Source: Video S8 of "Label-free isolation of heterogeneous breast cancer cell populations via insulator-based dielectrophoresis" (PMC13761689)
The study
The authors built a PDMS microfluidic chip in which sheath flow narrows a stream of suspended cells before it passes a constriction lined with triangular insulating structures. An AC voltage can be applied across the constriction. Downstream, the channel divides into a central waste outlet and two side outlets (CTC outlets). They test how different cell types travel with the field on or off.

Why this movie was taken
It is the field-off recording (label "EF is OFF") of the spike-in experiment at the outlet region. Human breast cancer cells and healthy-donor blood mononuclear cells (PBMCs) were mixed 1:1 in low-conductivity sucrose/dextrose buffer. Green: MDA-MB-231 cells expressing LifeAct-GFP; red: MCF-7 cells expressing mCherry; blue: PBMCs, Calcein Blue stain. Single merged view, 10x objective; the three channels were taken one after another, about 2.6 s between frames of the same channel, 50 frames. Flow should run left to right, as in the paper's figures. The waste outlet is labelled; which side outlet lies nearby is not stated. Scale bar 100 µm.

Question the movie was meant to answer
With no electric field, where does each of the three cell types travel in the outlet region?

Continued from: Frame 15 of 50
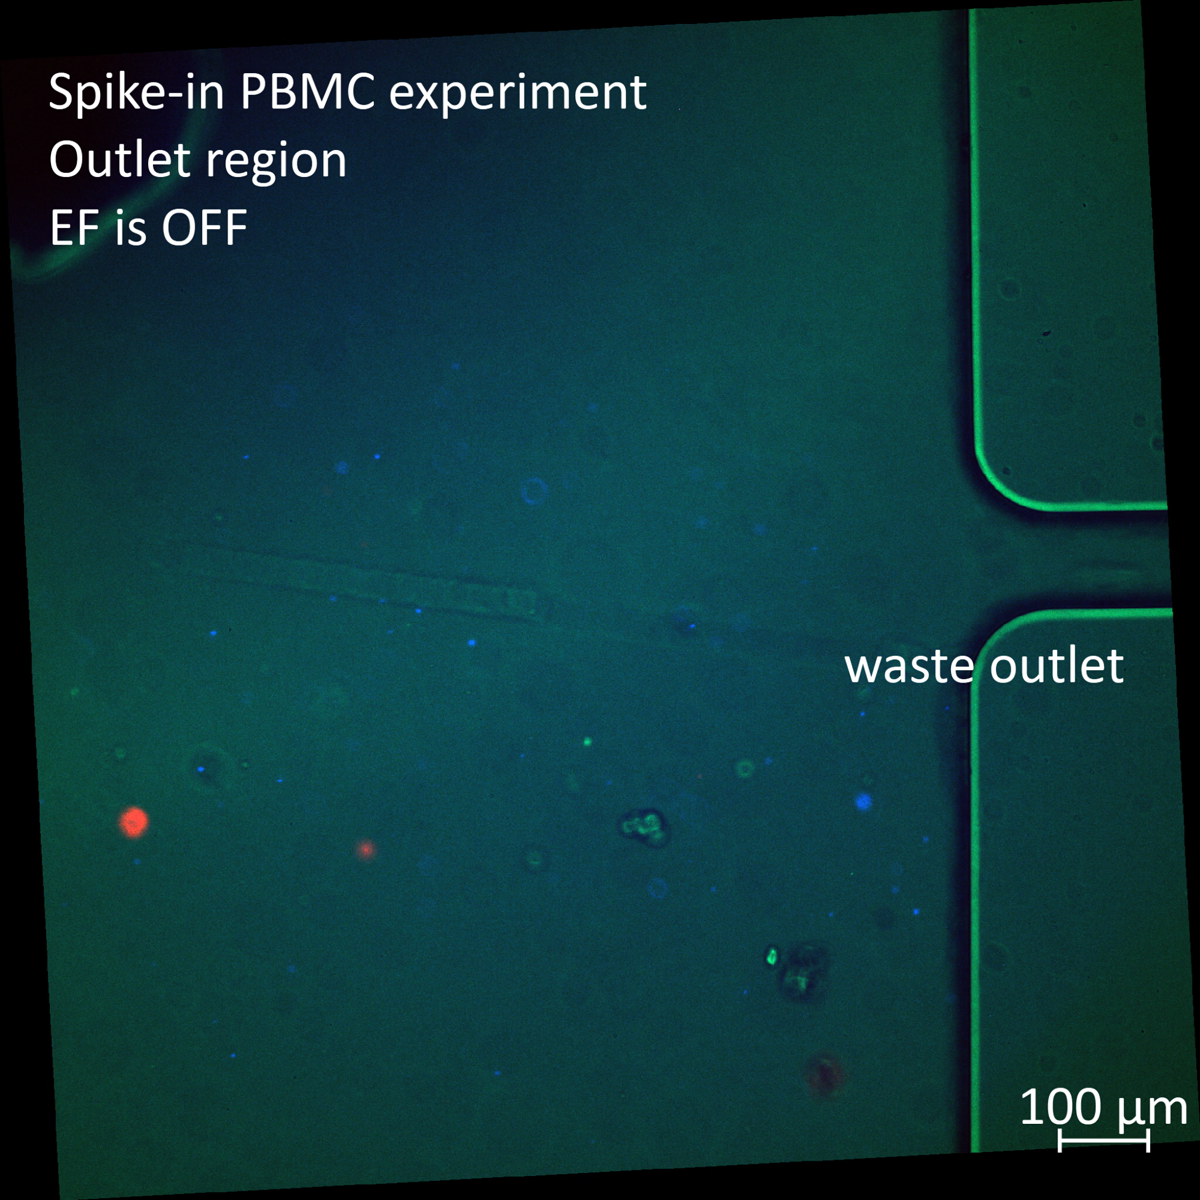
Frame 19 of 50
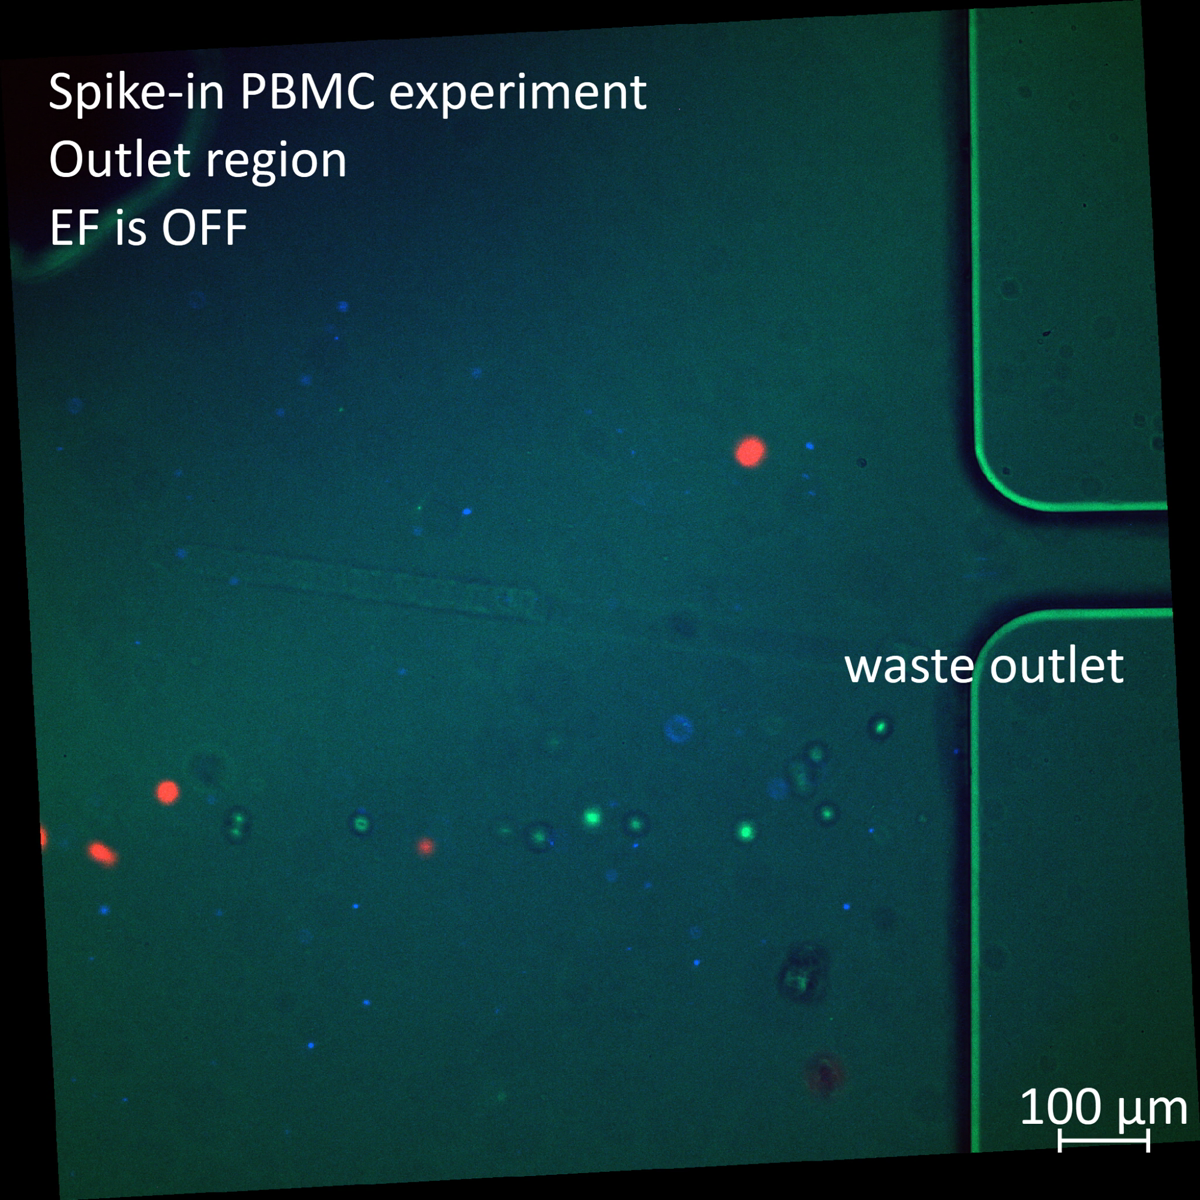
Flow is delivering the carcinoma cells in pulses along a fixed path. A dense mixed batch with two intense MDA-MB-231 cells came first, then two sparse frames, and now a new train in which GFP-channel cells lead and bright MCF-7 cells follow upstream. Cells probably enter unevenly because they settle or clump in the supply tubing, while the path itself stays set by drag. The train runs nearly parallel to the outlet axis and curves toward it only near the waste mouth, where streamlines converge.

Focusing remains imperfect: a large, bright MCF-7 body, a single cell or tight doublet, now sits on the far side of the axis close to the outlet.

PBMC-like points stay scattered. Calcein-Blue dashes near the waste mouth, sharp in the frame before this one and faint in this one, are probably PBMCs streaked by faster flow. They lie near the axis, as the earlier dash did, so some PBMCs approach the outlet centrally rather than along the carcinoma band.

The GFP-channel body beside the stuck clump disappeared within one frame, so it was most likely passing, not caught.

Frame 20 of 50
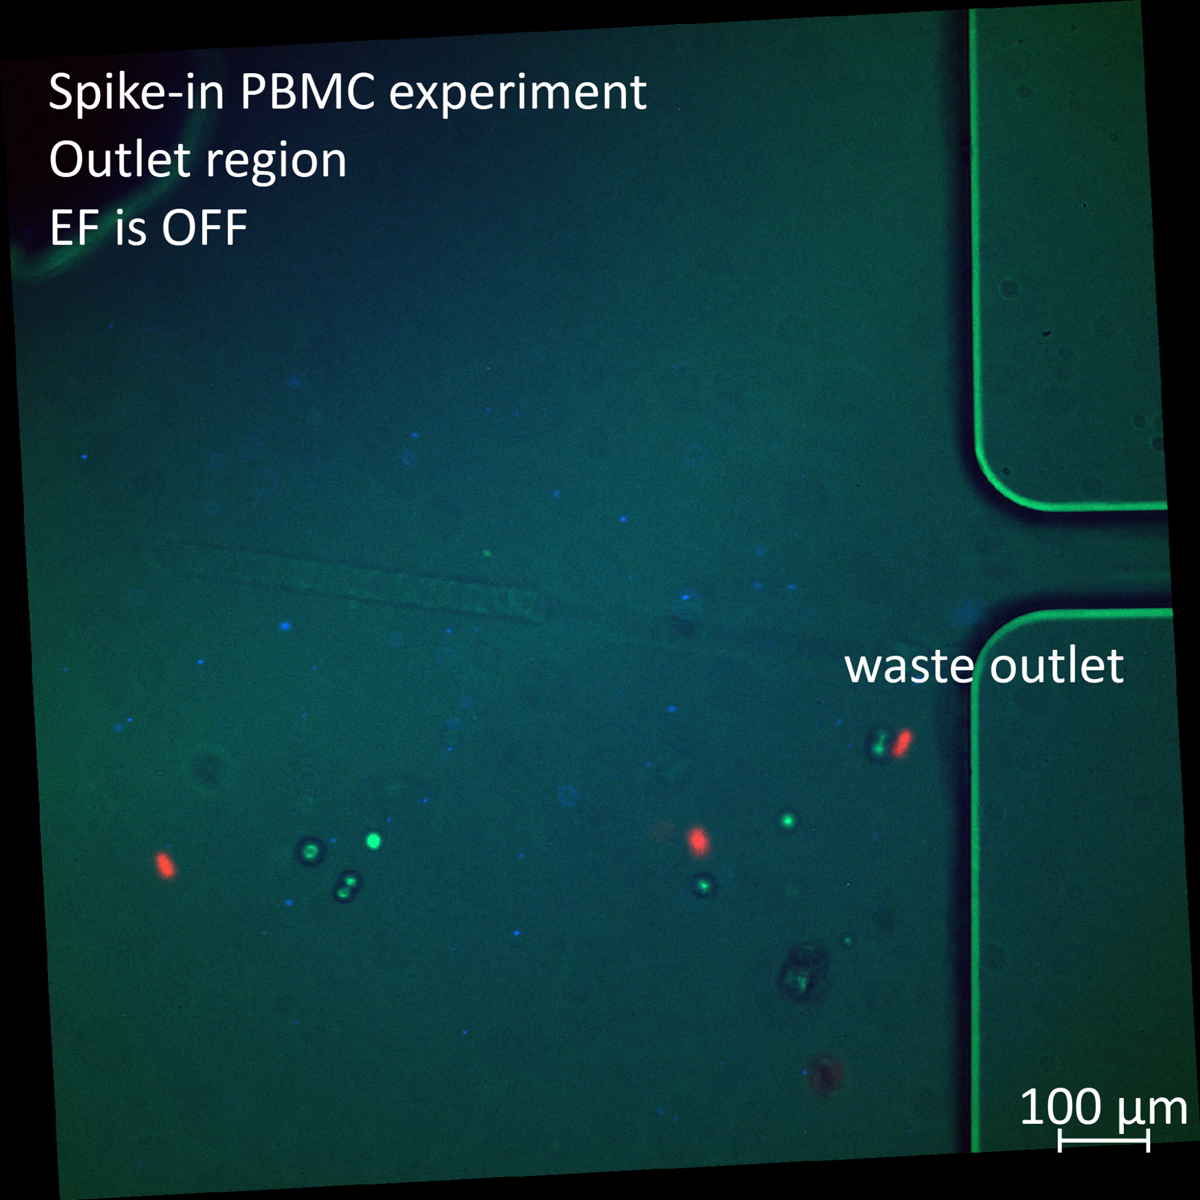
The flow has carried the train on toward the waste outlet, and both carcinoma lines still share one path. Of the MCF-7 cells that trailed far upstream, none is recognisable; a single elongated MCF-7 body lies there now, while another and a dark-rimmed GFP-channel pair sit together where the band bends toward the mouth. If that pair is the one seen upstream before, it travelled about 0.7 mm in 2.6 s, roughly 0.28 mm/s. That is a tentative match, but it hints that my earlier 0.35 mm/s may not hold for every cell, as expected if cells ride at different depths.

Two MCF-7 bodies are elongated across the flow, which motion streaking would not produce. They are more likely doublets or irregular cells tumbling in shear. The one at the bend is elongated along its path.

A faint GFP-channel streak lies inside the waste channel, a probable entry of uncertain line. The MCF-7 body on the far side of the axis has also left, so it was not stuck, but its exit was not seen. PBMC-like points remain scattered; a diffuse Calcein-Blue patch at the mouth may be a defocused PBMC entering.

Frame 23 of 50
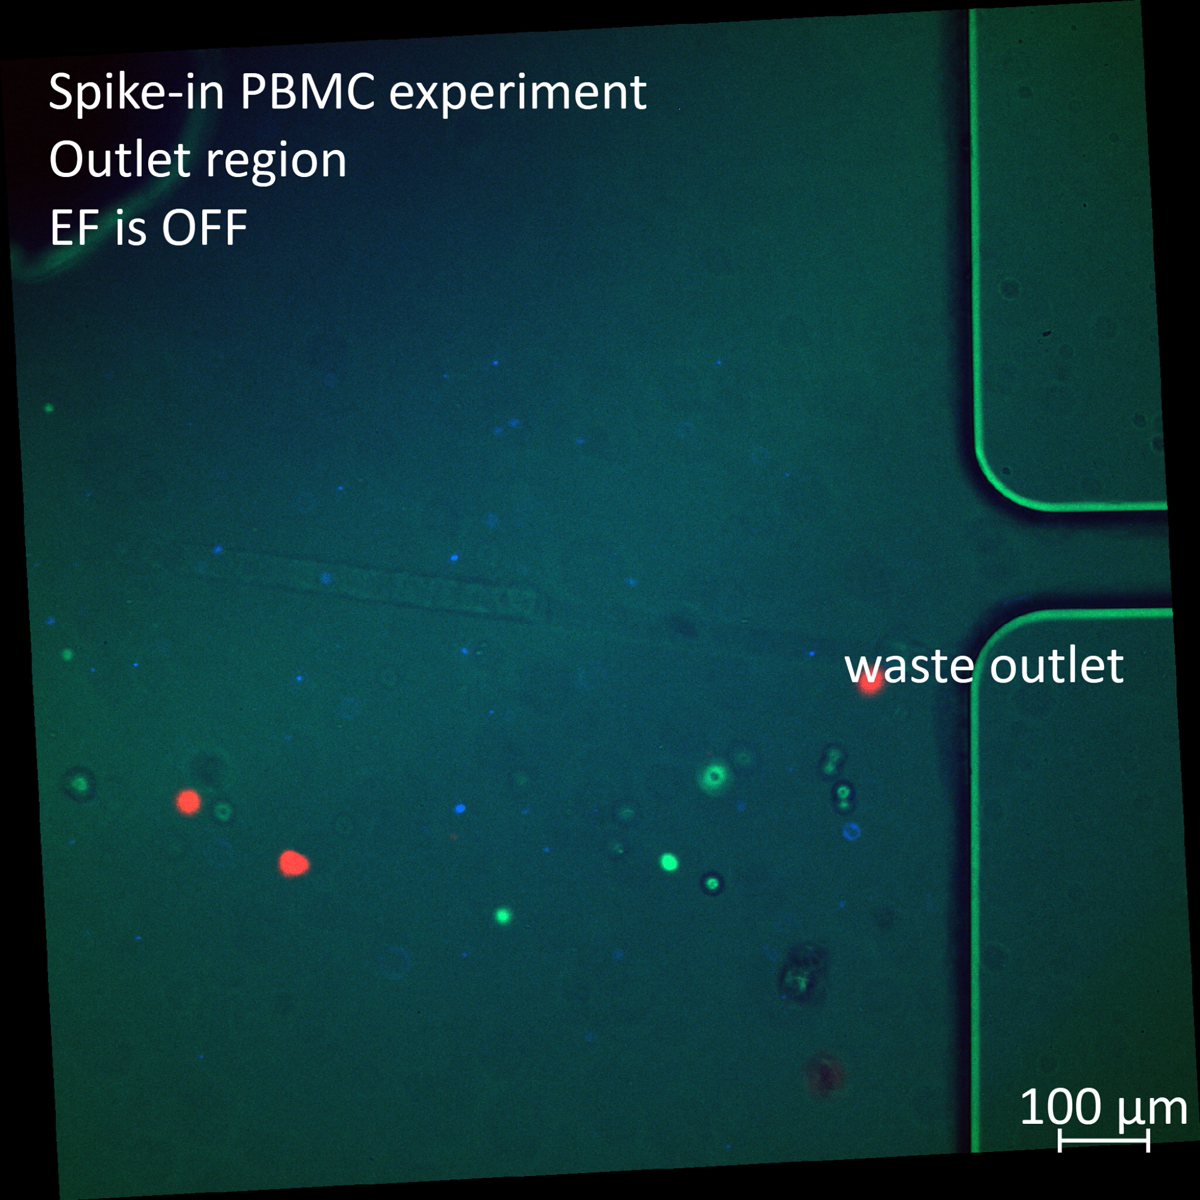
Drag is still carrying both carcinoma lines along one converging path, and the batch makeup keeps changing. A group of dark-rimmed GFP-channel cells reached the bend near the waste mouth first, followed by two large, round MCF-7 bodies. The current batch is mixed: an MCF-7 cell lies just outside the mouth, intense MDA-MB-231 candidates and dark-rimmed pairs follow, and two more MCF-7 bodies are upstream. If the dark-rimmed group is the one previously seen upstream, it moved about 0.5-0.6 mm in one frame, roughly 0.2 mm/s, slower than my earlier estimates.

Midway, one round MCF-7 cell lay almost on the outlet axis, then was gone. It probably entered the waste outlet, though this was not seen.

One of the two large MCF-7 bodies carried Calcein-Blue signal across much of its area. Its equally bright neighbour carried none, so mCherry bleed-through is unlikely. A defocused PBMC passing over it, an attached PBMC or dye taken up by the cell could each explain it, and sequential capture leaves contact unproven. PBMC-like points and defocused rings remain scattered, some now within the carcinoma band.

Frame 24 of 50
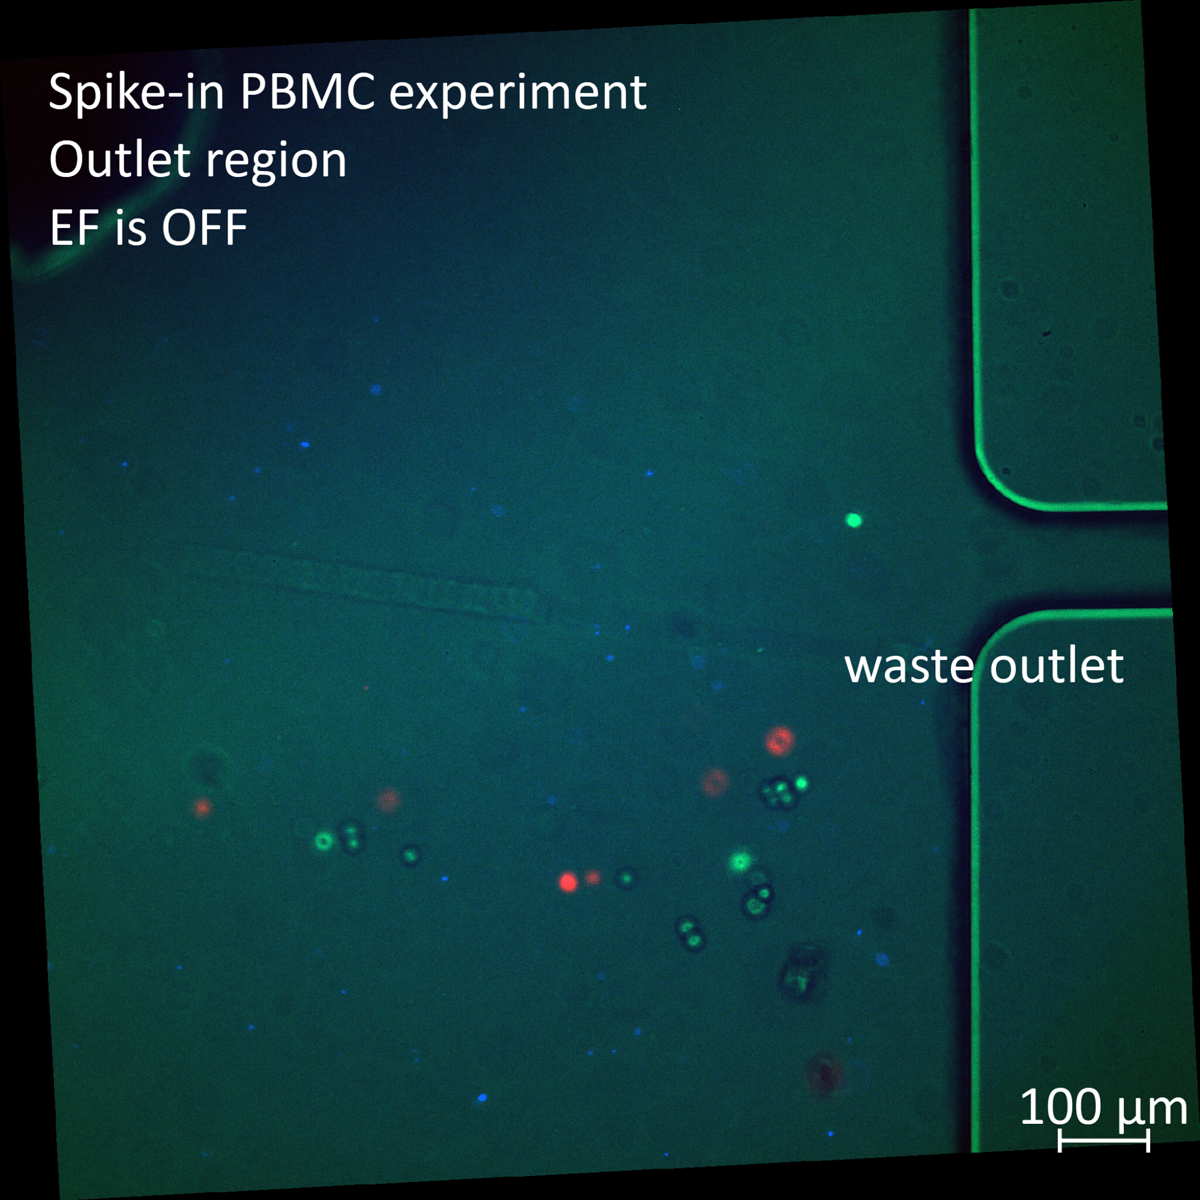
With the field off, flow has replaced the batch again, and both carcinoma lines still fill the band that bends toward the waste mouth. One intense, round MDA-MB-231 cell, however, now sits just outside the mouth on the far side of the outlet axis. Earlier strays were MCF-7 cells, so imperfect focusing affects both lines, as expected if drag treats them alike. Its entry is not seen.

The MCF-7 cells now differ greatly in brightness: one is compact and intense, while others are dim, diffuse or ring-like. Uneven mCherry expression may contribute, but the rings suggest defocus, so carcinoma cells probably also travel at several depths. Laminar flow is slower near the floor and ceiling, which could explain my conflicting speed estimates.

Several dark-rimmed GFP-channel pairs and a four-cell cluster show incomplete dissociation or re-aggregation, though their line remains uncertain. PBMC-like points still spread widely, one bright one well outside the carcinoma band on its outer side.

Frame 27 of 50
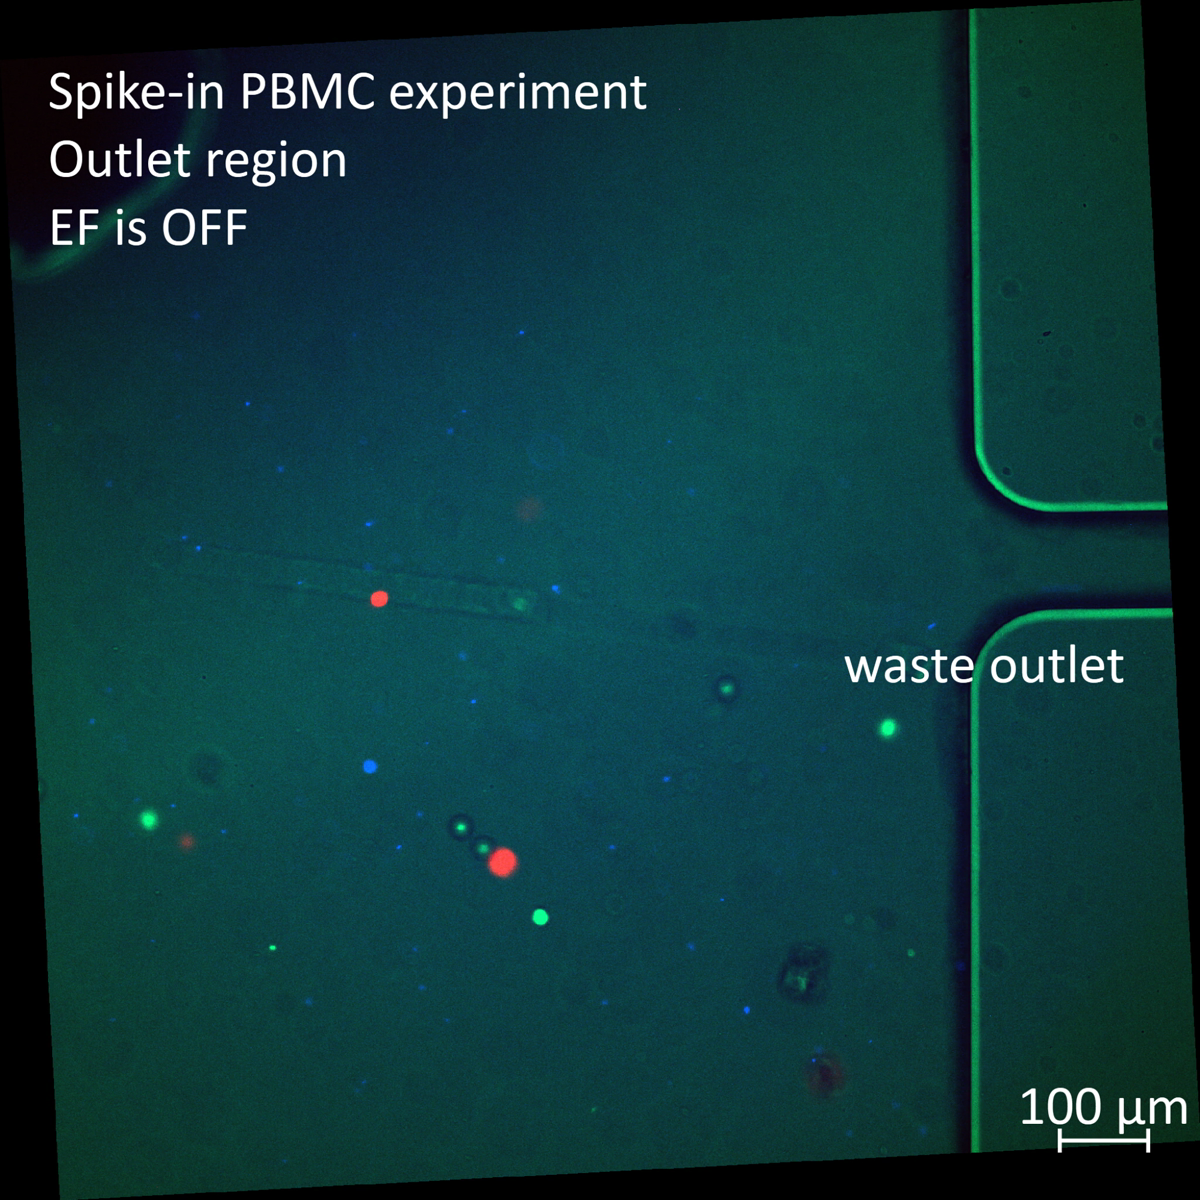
Flow is now spreading the carcinoma cells more widely, and the first well-supported entries into the waste outlet appear. After the dense batch cleared, fewer cells arrived: first a large MCF-7 doublet or clump, then a frame of GFP-channel cells only, and now a mixture. In the current frame a bright MCF-7 cell, a dimmer one and a faint GFP-channel cell lie on or near the outlet axis, while others keep to the usual band. With no field acting, small changes in the sheath balance or in where cells enter the stream probably cause this scatter.

One frame after the dense batch, a GFP-channel streak about 65 µm long lay inside the waste channel, with a fainter one at its lip. The long one lacks the dark rim of refracting cells and holds about as much total signal as an intense cell, so it is most likely an MDA-MB-231 cell smeared by faster flow. An intense MDA-MB-231 cell now approaches the opening.

One round Calcein-Blue cell, about 15 µm across, lies between the axis and the carcinoma band; it could be a monocyte, typically larger than a lymphocyte. A Calcein-Blue streak about 45 µm long lies inside the waste channel along the wall on the band's side, so a PBMC has probably entered, and a tilted dash at the mouth's edge suggests another. Other PBMC-like points remain scattered.

